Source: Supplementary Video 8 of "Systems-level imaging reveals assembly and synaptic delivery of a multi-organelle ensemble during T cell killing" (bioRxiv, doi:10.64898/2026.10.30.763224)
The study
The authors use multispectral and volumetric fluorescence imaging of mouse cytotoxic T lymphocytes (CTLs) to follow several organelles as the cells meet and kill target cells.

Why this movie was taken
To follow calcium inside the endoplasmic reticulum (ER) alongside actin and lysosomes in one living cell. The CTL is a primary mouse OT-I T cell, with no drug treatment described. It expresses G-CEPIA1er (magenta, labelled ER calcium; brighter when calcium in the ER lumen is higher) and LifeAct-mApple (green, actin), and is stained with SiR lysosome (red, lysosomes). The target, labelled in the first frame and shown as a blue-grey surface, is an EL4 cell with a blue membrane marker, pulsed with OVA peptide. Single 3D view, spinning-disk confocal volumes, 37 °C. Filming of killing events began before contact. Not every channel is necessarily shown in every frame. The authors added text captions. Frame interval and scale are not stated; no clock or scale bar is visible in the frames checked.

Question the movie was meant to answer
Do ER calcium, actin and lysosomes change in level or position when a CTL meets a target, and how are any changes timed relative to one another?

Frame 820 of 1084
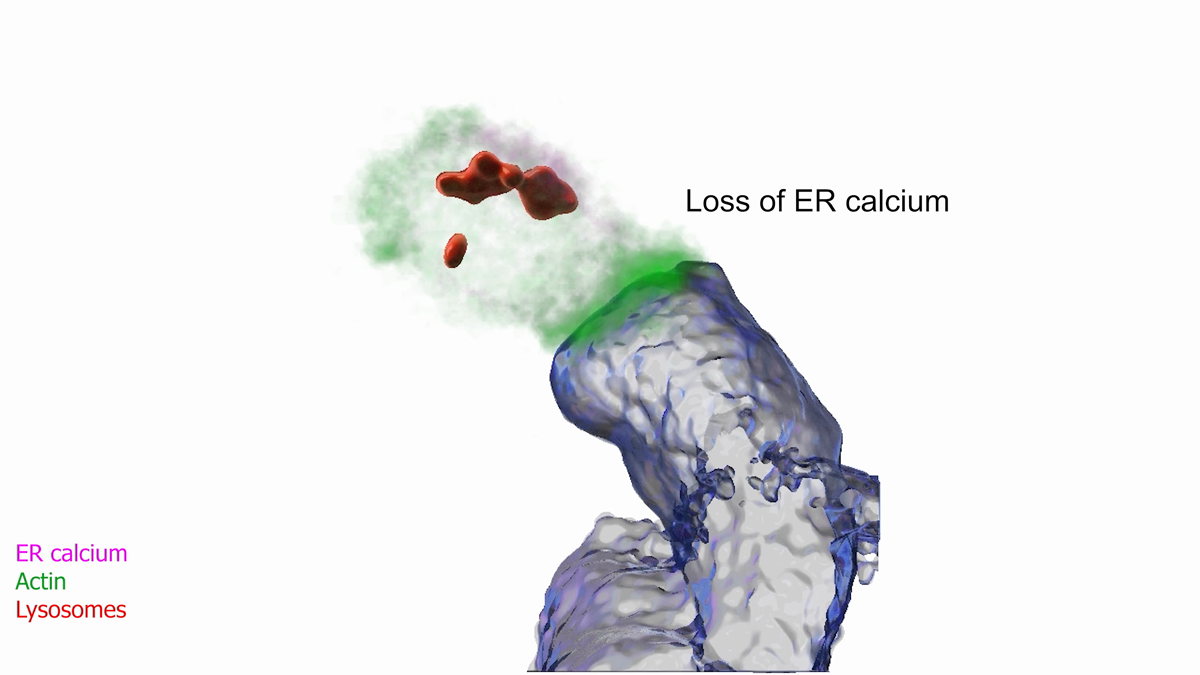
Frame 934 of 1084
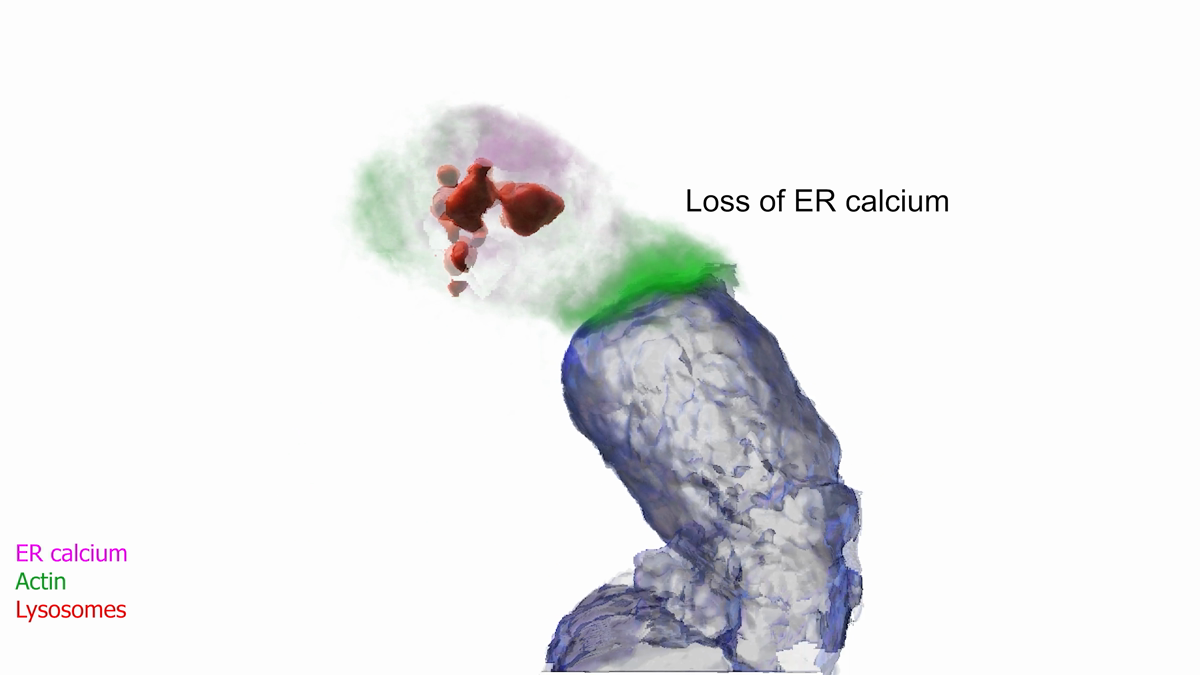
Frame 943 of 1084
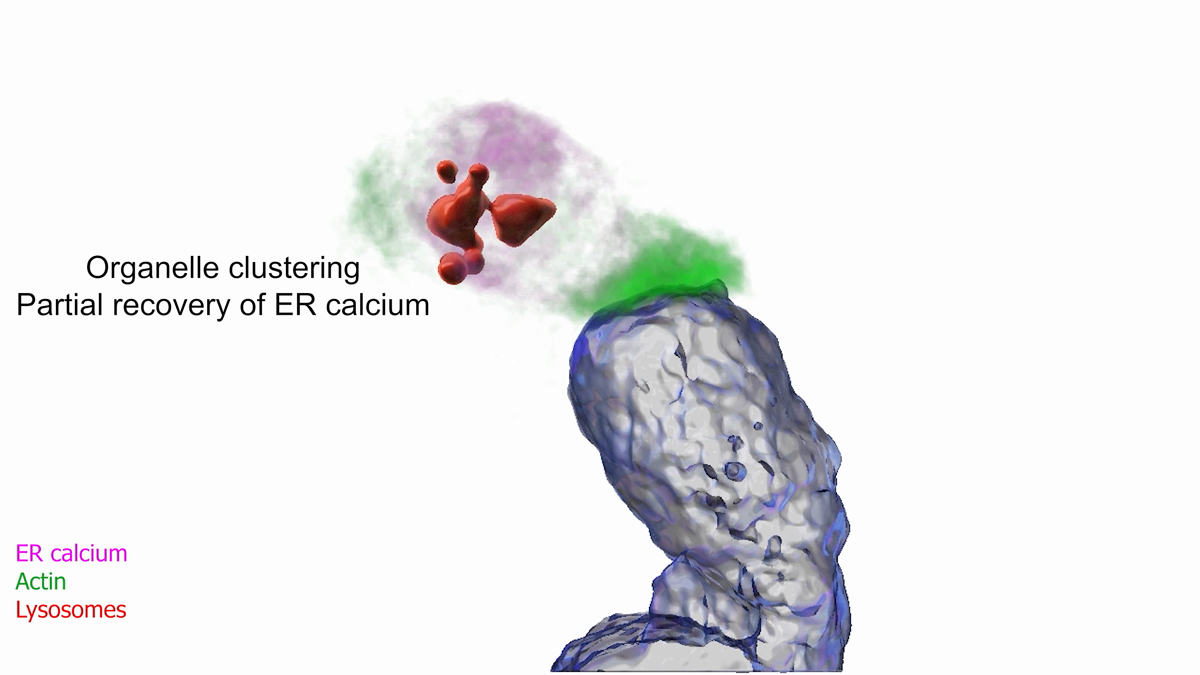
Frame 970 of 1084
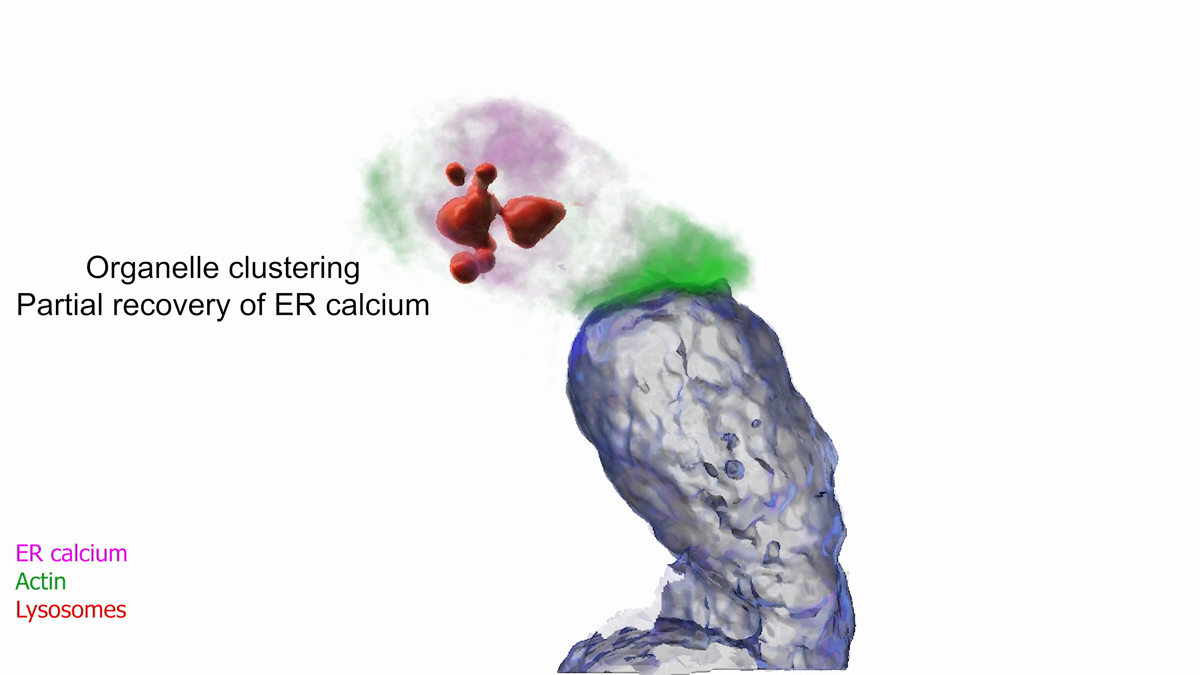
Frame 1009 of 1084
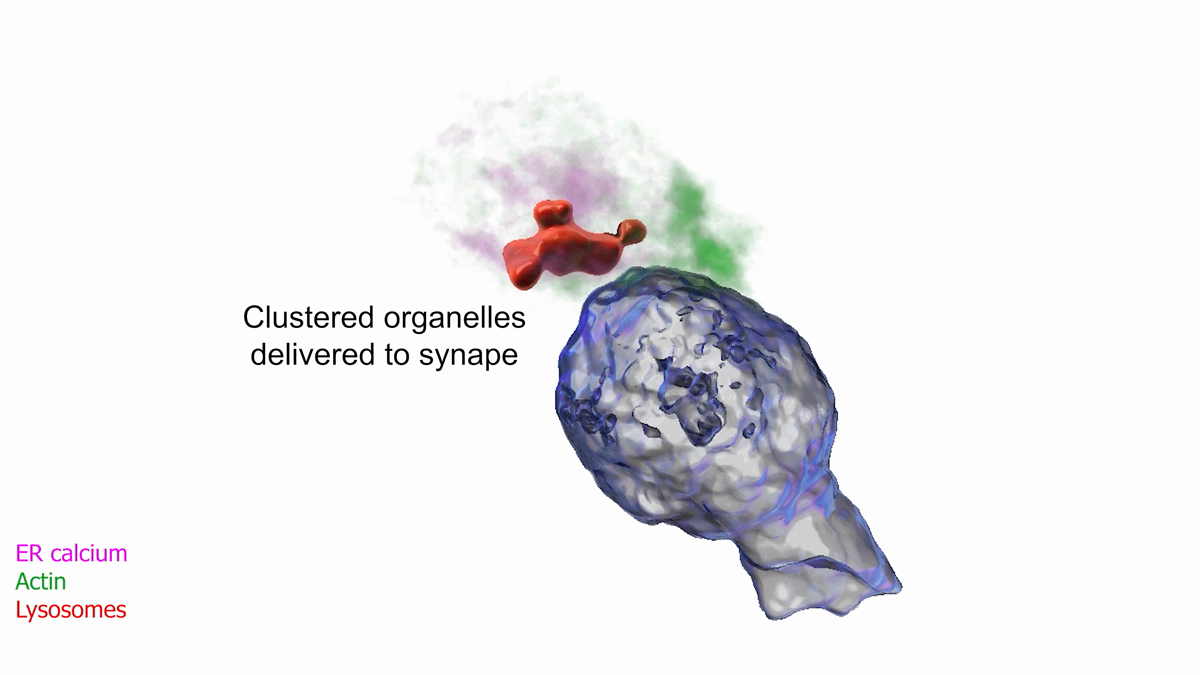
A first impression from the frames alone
ER calcium signal partly returns as lysosomes compact, before they are delivered. Seen: the faint trace at 820 becomes a clear haze on two sides of a compact lysosome group by 934-943, while a broad lysosome-free stretch still separates the group from the contact. Inference: refilling (or local ER gathering) coincides with organelle clustering and precedes delivery, which raises the possibility that a change of calcium phase, from release to recovery, marks the switch from clustering to transport. The background does not explain why a store should begin recovering while the synapse is still building. A rise also argues against bleaching as the sole cause of the loss.

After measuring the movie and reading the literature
T cell calcium store partly refills during clustering
In the one killer T cell shown, the signal from the internal calcium store drops when it meets its target and partly returns as its lysosomes gather, before they reach the contact; the paper already states and plots this.

The tests that would settle cause are missing: no calcium-insensitive ER marker in this cell, no block of refilling after depletion, and only one of four cells plotted. What follows rests on 1 of 1 filmed event.

A killer T cell that recognises its target releases calcium from its ER, gathers its lysosomes at the rear and carries them to the contact. The first reader noticed the ER calcium signal coming partly back as the lysosomes compact and before they arrive. That is correct, and it is what the authors say.

In the pixels, the signal almost vanishes after contact, remains a trace in the next dataset, and returns as a haze around the lysosomes at frame 935. The movie is seven stills, so this is one step between time points, probably 45 s apart. Purple area grows about eleven-fold across it, against at most 1.3% variation in the sum within a still. The nearest lysosome edge is then 102 pixels from the target, and 7 in the next dataset, in projection.

The size should not be taken from the movie. Plotted whole-cell fluorescence falls only to about 0.54 and climbs to about 0.72. Adding the actin layer to unchanged data removed about half of the purple, even where it was brightest. After frame 951 the purple falls while the plotted trace is flat.

Is it calcium? Probably. The authors integrate background-subtracted signal over the cell without bleaching correction; bleaching cannot make it rise, and crowding should largely cancel. But the ER contracts over these minutes in other cells. A calcium-insensitive marker in Supplementary Video 4 keeps a steady median brightness, yet its area and sum halve as that cell rounds up, so that control does not decide. Partial refilling is what known biology predicts: STIM-dependent in Jurkat cells, STIM/Orai-dependent in HEK cells. That offers an ordinary answer to why a store recovers while the synapse is still forming.

The proposed switch, recovery as the signal to begin transport, is not supported. Lysosome spread had fallen from 89 to 46 pixels while rendered purple was still low, though the plotted trace had begun to rise by then, so the order of onset is unresolved. Thapsigargin causes clustering without directional relocation: depletion is not enough for delivery, but refilling is not shown to be what is missing.

The text states recovery to about 70% coinciding with lysosomal clustering, Fig. 5b plots it, and the caption and supplement still name it. Only the untested switch idea goes beyond the paper.

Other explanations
1. ER gathering without a calcium change. For: in the authors' other cells ER spread falls from about 3.1 to 2.0 um between 0 and 135 s (Fig. 3e); in Fig. 5a the ER of this cell changes from a long to a round shape as it brightens. Against: the integrated trace rises too. In Video 4 (1 cell) the calcium-insensitive KDEL marker has median brightness 103-104, 113-119, 119-120, 110-119, 120 at 0, 60, 120, 180, 240 s, with no dip and return; but its orange area rises from about 7,900 to 9,000 then halves to about 4,200 at 180 s, and its sum falls likewise. Camera, layers and colour mixing change, so this control cannot decide. About 20-25% as sole cause; it very likely enlarges the displayed rise.
2. Display artefact: the actin layer hides purple and green thins later (967k at 771, 559k at 881, 297k at 951). Against: the single-channel images also brighten, and purple falls after 951 although green does not increase. Under 5% as sole cause; it makes fold changes unusable.
3. The Otsu actin mask alters the integral as the cell rounds. Untestable here; about 5%.
4. Bleaching as sole cause of the loss: rejected, since it cannot give a later rise.

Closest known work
Nearest: the source preprint itself (opened), same cell, same recovery, same timing; nothing observed here is left as new.
PMC10641176 (opened, passages): Jurkat T cells, CEPIAer, ER refilling after CPA washout depends on STIM; no target cell or organelle tracking.
PMC6153602 (opened, passages): CEPIA1er in HEK cells, acute refilling abolished without STIM or Orai; different cell.
PMC8302442 (opened, passages): OT-I CTLs on EL4; cytosolic calcium flux at a mean of 55 s precedes uropod retraction and centrosome docking, and longer flux goes with docking. Cytosolic, not ER, calcium.
PMC4448150 (opened, passages; timing from abstract): granules cluster around the moving centrosome within 2.5 min and arrive after 6 min; no ER calcium.
PMC2791175 (opened, search words not matched; abstract only): granule recruitment needs high-avidity signals.

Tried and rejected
Optical-density unmixing: the first run crashed; the second included caption text and cut off the top of the cell, so only its lysosome measures are used (radius, edge distance), not its magenta, actin or cell-area values. Whole-picture purple was repeated in a box. Fading in layers on unchanged data was used as a control and showed that rendered purple is not quantitative. Video 4 ER marker: median flat but area and sum halve, so inconclusive. Video 6 shows mainly segmented surfaces and Video 7 reports ER-PM contacts, so neither tests ER calcium.

